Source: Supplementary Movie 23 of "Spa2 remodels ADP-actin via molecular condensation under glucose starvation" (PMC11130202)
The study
The authors ask how Spa2, a polarisome scaffold protein, acts on actin in different nucleotide states, using living yeast under energy starvation and purified proteins.

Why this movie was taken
It is a cell-free test of an engineered Spa2 fragment, amino acids 281-535 fused to a trimerization coiled-coil motif, made to examine the role of Spa2 valency. Purified actin (rabbit skeletal muscle) in the ATP-bound state was imaged by TIRF microscopy in a flow chamber. By the general methods, 10% of the actin carries Oregon Green 488, so bright signal reports actin, and 0.5% carries biotin for tethering to the streptavidin-treated coverslip; Spa2 is not stated to be labelled here. Left panel: ATP-actin alone. Right panel: ATP-actin plus the Spa2(281-535)-trimer. The printed clock (min:s) runs from 00:00 to 54:00, about 90 s per frame. The text available does not give this movie's protein concentrations or scale bar length.

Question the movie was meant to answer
Does the Spa2(281-535)-trimer change how ATP-actin assembles or how its filaments are arranged over time, compared with actin alone?

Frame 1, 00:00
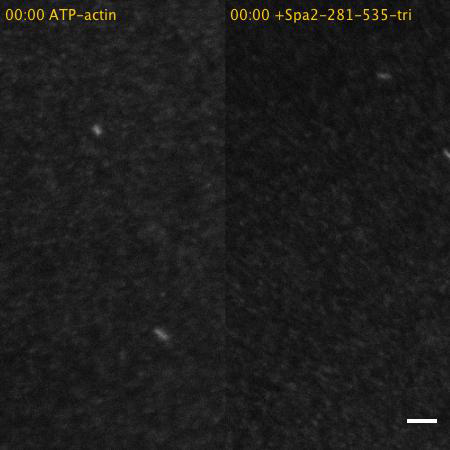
Purified ATP-actin is just beginning to polymerize. Actin monomers assemble spontaneously but slowly at first, because dimers and trimers fall apart easily. Once a nucleus survives, it elongates, faster at the barbed end than at the pointed end, and its subunits then hydrolyse ATP and release phosphate. The supply of free monomer limits how far this goes. In this chamber a small biotinylated fraction of the actin tethers filaments to the streptavidin surface, and TIRF shows the labelled actin held close to the glass.

The experiment asks whether three linked copies of Spa2(281-535) alter this program. A trimer that binds actin at several sites could stabilize nuclei, crosslink filaments into bundles, or, by holding monomers or ends, slow growth. Because Spa2 is not stated to be labelled, its action must be read from actin alone.

At time zero both reactions hold almost only unpolymerized actin, probably the source of much of the faint haze. Each field has just two short filaments or seeds near the surface: a compact spot and a short rod in actin alone, and a short rod plus one cut by the field edge with the trimer. So the trimer has produced no visible burst of nucleation or clustering yet, and counts this low cannot separate the conditions.

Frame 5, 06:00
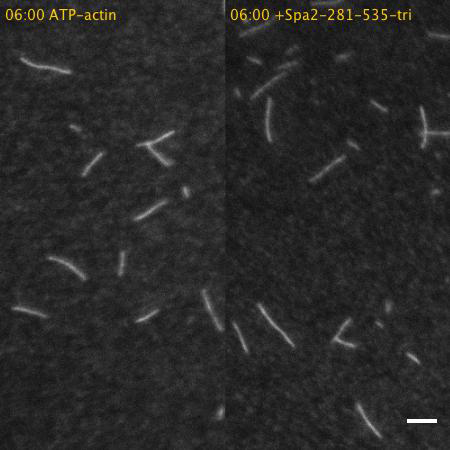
Both reactions have left the nucleation lag: surviving nuclei are elongating while new filaments keep appearing. Actin alone goes from two short seeds to about a dozen filaments. With the trimer, filaments appear sooner (about eight against two by 01:30) and number roughly two dozen by 06:00. The longest are similar in both, so elongation is not obviously faster or blocked. The trimer may stabilize small actin oligomers, or it may help filaments land and stay near the glass; one field per condition cannot distinguish these from sampling.

Many filaments shift, turn or bend between frames, so they are probably held at only one or a few biotinylated subunits. With the trimer, a V-shaped pair and a crossing pair persist from 04:30 to 06:00, compatible with crosslinking. Yet actin alone also forms a Y-shaped contact by 06:00, and without a branching factor such as Arp2/3 this is probably filaments touching or overlapping. Neither reaction shows thick bundles yet.

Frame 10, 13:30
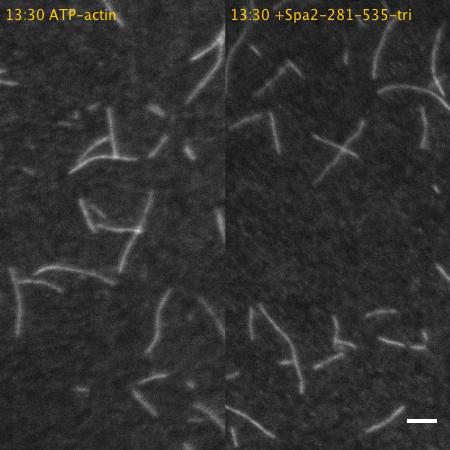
Both reactions are now mainly elongating, and more filaments have appeared in actin alone, so the trimer's early lead in filament number has largely closed. The longest filaments remain of similar length, so there is no sign that the trimer strongly blocks or speeds growth. With the trimer, two well-anchored filaments keep one end nearly fixed while the other advances; the growing end is probably the barbed end.

The clearer contrast is mobility. Actin alone keeps pivoting and drifting, and its Y-shaped contact came apart by 07:30, supporting chance overlap rather than a branch. With the trimer, several filaments hold their positions and the V-shaped pair survives to 13:30. The trimer may link filaments to each other or to the glass, though uneven biotin tethering could do the same. Persistent contact is not unique to it: one crossing in actin alone lasts from 09:00, and some trimer contacts also rearrange. Thick bundles are still absent.

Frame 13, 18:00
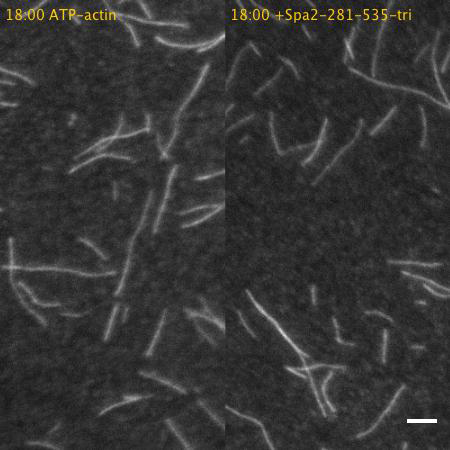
Elongation still dominates in both reactions, and monomer is evidently not yet exhausted. A long filament in each advances by about one scale-bar length while staying largely in place, so the trimer causes no obvious change in growth rate.

Their contacts now begin to differ. With the trimer, a second filament comes to lie along the longest one by 15:00, making a brighter, straighter stretch that persists to 18:00 and fans into separate filaments at its lower end, where shorter ones also gather. This may be an early two-filament bundle, as expected if linked Spa2 copies bridge neighbours, but chance overlap is not excluded.

Actin alone also aligns filaments: its long-lived crossing folds into side-by-side contact at 16:30, then separates by 18:00. Yet the trimer does not lock every contact, since its X-shaped crossing comes apart by 16:30 and the V-shaped pair has loosened at its apex. Any crosslinking is therefore probably sparse or reversible.

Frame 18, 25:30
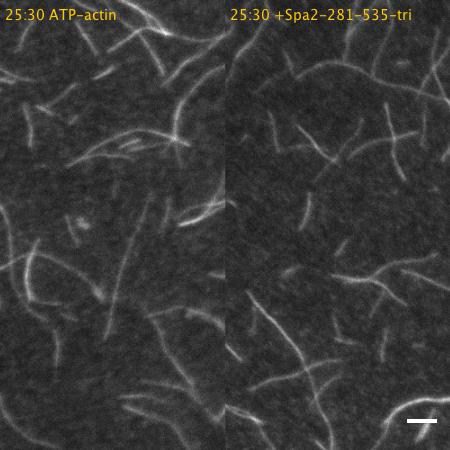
Elongation continues unevenly in both reactions, and filaments increasingly meet because they are longer. With the trimer, the long upper filament holds its far end while its free end advances by well over one scale-bar length, mostly after 21:00. Yet several short, stationary filaments in this reaction hardly lengthen. In actin alone, a long anchored filament becomes continuous with a short one just beyond its tip by 19:30, through overlap or perhaps end-to-end annealing, then gains almost nothing. Growth on some filaments shows that monomer remains; surface attachment or damaged ends may be stalling the others.

The possible trimer bundle noted at 18:00 now looks weaker: its fan resolves into simple crossings and the shared stretch does not thicken. Several trimer filaments still keep lasting contacts, and a brighter curved strand near the lower edge may be two overlapping filaments. Actin alone forms similar bright overlaps at its crossings, so strong crosslinking by the trimer is not evident.

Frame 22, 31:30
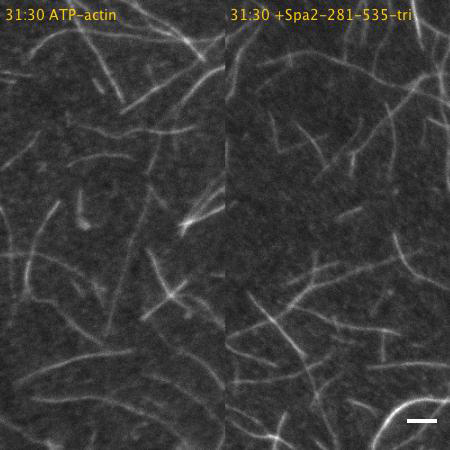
Elongation continues in both reactions, so usable monomer remains. With the trimer, a mid-field filament pivots upward about its lower end by 27:00, then its far end advances by roughly one scale-bar length. The long arched filament above it also extends its free end. Several short trimer filaments and the long straight one in actin alone gain almost nothing, so stalling occurs with or without Spa2.

The trimer does not freeze the array. Near its anchored diagonal filament, long neighbours swing in at 27:00, rearrange into a fan by 30:00, then share a short stretch at 31:30. Yet filaments still hold their places somewhat better with it: about 60% of their length lies where it was 90 s earlier, against about 50% in actin alone. Extra links to neighbours or to the glass could do this, but so could denser biotin tethering in that field.

The best bundle candidate is the curved strand near the lower edge, which has carried nearly twice its former single-filament signal since 25:30 and now shines along most of its path, as if two filaments were aligned. Yet actin alone keeps a bright overlap throughout the interval, so crosslinking by the trimer remains unproven.

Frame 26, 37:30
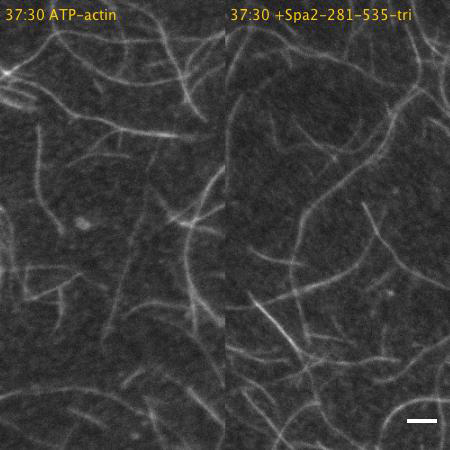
Filament rearrangement now outweighs any clear elongation in both reactions, because long filaments held at few points can sweep far and meet. The two arrays differ in how much they move. With the trimer, nearly half of the filament length still lies where it was 90 s before; in actin alone this falls to about a third, and to about a quarter by the end of the interval. Trimer links between neighbours or to the glass would damp sweeping in this way, but more biotin tethers in that field would too.

With the trimer, two long filaments lie nearly parallel by 36:00, and a thinner one meets their lower end. By 37:30 they make a continuous path running most of the field's height, with the strands still partly separable in its upper part. This is probably lateral overlap plus tip-to-tip contact or annealing, since most of the added length was already present as filament.

The anchored diagonal filament keeps a bright stretch from 34:30, another possible two-filament bundle. The lower curved strand, however, has dimmed by 34:30, suggesting its partner left.

Actin alone also makes contacts: a loosely held filament forms a hairpin at 36:00 that is gone by 37:30, and another aligns along its neighbour with a bright overlap. Contact alone is therefore not the trimer's signature, and stable bundling is still not shown.

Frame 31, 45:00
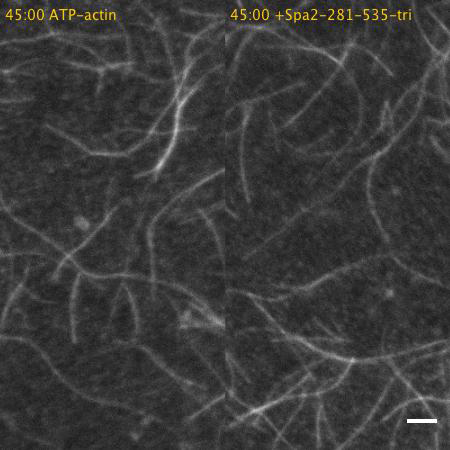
Rearrangement still dominates in both reactions, and elongation is hard to measure because long filaments swing in and out of the evanescent field. Actin alone now sweeps far more widely. Under a fifth of its filament length is found in the same place 90 s later, little above what chance overlap would give, against about two fifths with the trimer. The trimer array is thus restrained but not locked, by sparse reversible links or simply by better tethering.

With the trimer, the long path seen at 37:30 lies as two roughly parallel strands at 39:00, runs as one path again by 40:30, and by 43:30 forks in its lower part, one arm meeting a neighbouring filament and the other running diagonally away. Its upper part keeps much the same course throughout, with strands side by side or merged. A fork with both arms intact argues against annealing and for reversible side-by-side contact.

The anchored diagonal filament holds its place to 43:30 while others fan from its lower end. By 45:00 a curved strand follows its course and meets several filaments at a node, with another bright convergence below. Trimer bridging could favour such meeting points, but crowding of longer filaments could too.

In actin alone at 45:00, several filaments converge into a stretch as bright as any with the trimer. Alignment and brightness therefore do not by themselves show Spa2 crosslinking.

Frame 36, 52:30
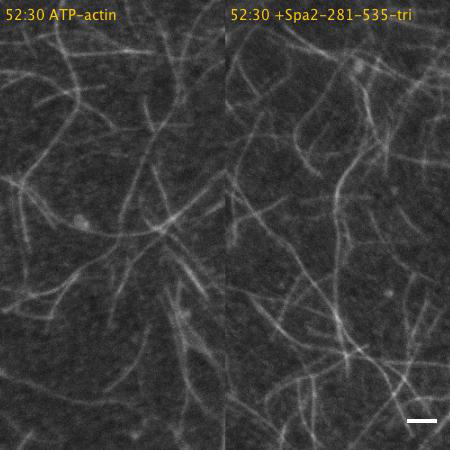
Thermally driven rearrangement still dominates both reactions, and filaments sweep too far between frames for net elongation to be read. Actin alone loses its bright convergence by 46:30. Two of its filaments then align into a bright diagonal stretch at 48:00 that has separated by 49:30. A crossing formed by 49:30 then stays near the same place to 52:30, so a contact can last minutes without Spa2.

With the trimer, the node and bright convergence of 45:00 disperse by 48:00, which favours transient meeting over stable crosslinking. At 51:00 its field abruptly becomes denser, while actin alone does not change. One 90 s step is too short for growth at the rates seen earlier, so long filaments lying above the glass have probably settled into the evanescent field. One reached down from the upper array by 49:30, and at 51:00 a long filament on a similar course crosses another low in the field. They still meet at 52:30, with others joining in a new node. One tethered filament keeps its upper course throughout.

Filaments with the trimer still hold their places about twice as often from frame to frame as those in actin alone. Weak, reversible bridging or stronger surface holding could explain that, but nothing here thickens into a lasting bundle. Both reactions look like loose, entangled filament arrays.

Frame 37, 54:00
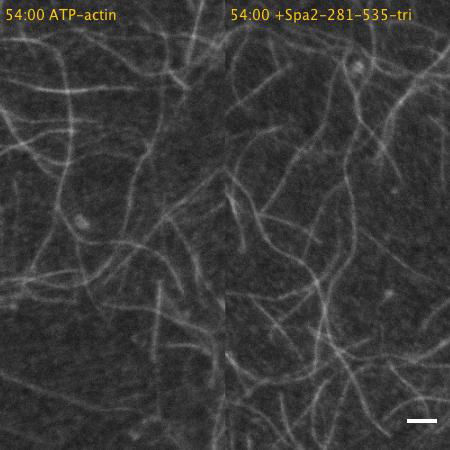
Thermal bending and sliding still reshape both arrays in this last interval, with no net elongation readable. In actin alone, a long filament that ended in a bright shared stretch at 52:30 swings that end free and curves away below. Yet it still crosses the other long filament within about one scale-bar length of where such a crossing has sat since 49:30. One contact opens while another persists, so a lasting crossing does not require Spa2.

With the trimer, the two long filaments that met at 51:00 still meet, but their junction has shifted upward and the node beneath it has opened into separate strands. A contact that moves along its filaments suggests sliding overlap or weak, rapidly exchanging bridges rather than a fixed crosslink.

By 54:00 both reactions are loose meshes of long, mostly single filaments. The trimer neither blocks ATP-actin assembly nor produces lasting thick bundles here. The most consistent difference is that its filaments move less: in nearly every interval more of their length stays in place than in actin alone. An earlier appearance of filaments comes second and was brief. With one field each, uneven tethering, modest effects on nucleation and true changes in contact lifetime remain unresolved.

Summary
Purified ATP-actin assembles by slow nucleation, then elongation while free monomer lasts. Sparse biotin tethers hold filaments to the glass, leaving the rest free to bend and sweep. At 00:00 each reaction shows only two short filaments or seeds. By 01:30 the trimer reaction has about eight filaments against two in actin alone, and by 06:00 roughly two dozen against a dozen. Actin alone largely closes that gap by 13:30, and the longest filaments stay similar in length. Elongation dominates until about 31:30, although some filaments stall in both reactions. From then on, thermal rearrangement of long filaments outweighs readable growth. Filaments hold their places better with the trimer in nearly every interval: about 59% of their length against 35% from one frame to the next at 06:00 to 13:30, nearly equal at 13:30 to 25:30, then 43% against 18% at 37:30 to 45:00. Filaments align, cross and separate in both reactions: actin alone forms a bright convergence at 45:00 that is gone by 46:30, and the trimer's node of 45:00 disperses by 48:00. The trimer field becomes abruptly denser at 51:00, probably as filaments settle onto the glass. At 54:00 both are loose meshes of mostly single filaments.

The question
The movie answers partly. The Spa2(281-535)-trimer does not visibly block ATP-actin assembly: filaments grow to similar lengths (13:30, 31:30) and fill both fields by 54:00. It also produces no lasting thick bundles; the best candidate, a strand at nearly twice single-filament signal, lasts only from 25:30 to about 33:00. Bright overlaps form and dissolve with and without it. What differs throughout is mobility, which suggests that the trimer adds weak links between filaments or to the glass, though uneven tethering could do the same. The paper's companion movie of ADP-actin with this trimer (Supplementary Movie 21) looks very different: there a dense mesh gathers into thick, lasting bundles by about 24:00, while ADP-actin alone stays unbundled. That contrast suggests that the trimer's bundling depends on actin's nucleotide state, but protein concentrations would have to be matched to be sure.

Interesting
1. Filaments with the trimer move less, most clearly from 33:00 to 49:30. Confidence in the difference is fairly high for these fields, and in Spa2 as its cause low to moderate. In the companion ATP-actin movie (Supplementary Movie 18), filaments with Spa2(1-535) also held their places better than with actin alone or Spa2(1-281), but actin alone varies between fields. Labelled trimer, matched tether density, many fields and contact lifetimes compared with monomeric Spa2(281-535) would separate crosslinking from surface holding.

2. Filaments appear earlier with the trimer (01:30 to 06:00). It might stabilize small actin oligomers or help filaments land. Confidence is low: the companion ATP-actin movie with this trimer (Supplementary Movie 22) shows only a few filaments in every condition at 03:00 and no clear lead. Counts over many fields, bulk pyrene-actin assembly, and landing assays with preformed filaments would test it.

3. Some filaments stall while neighbours elongate, with or without the trimer (25:30, 31:30). Their barbed ends may be blocked by the surface, photodamage or trace capping protein; pointed ends can also enter a non-elongating state of their own (PMC4375888). That stalling occurs is fairly certain; its cause is not. Lower illumination, altered tether density and two-colour actin to mark new growth would test this.

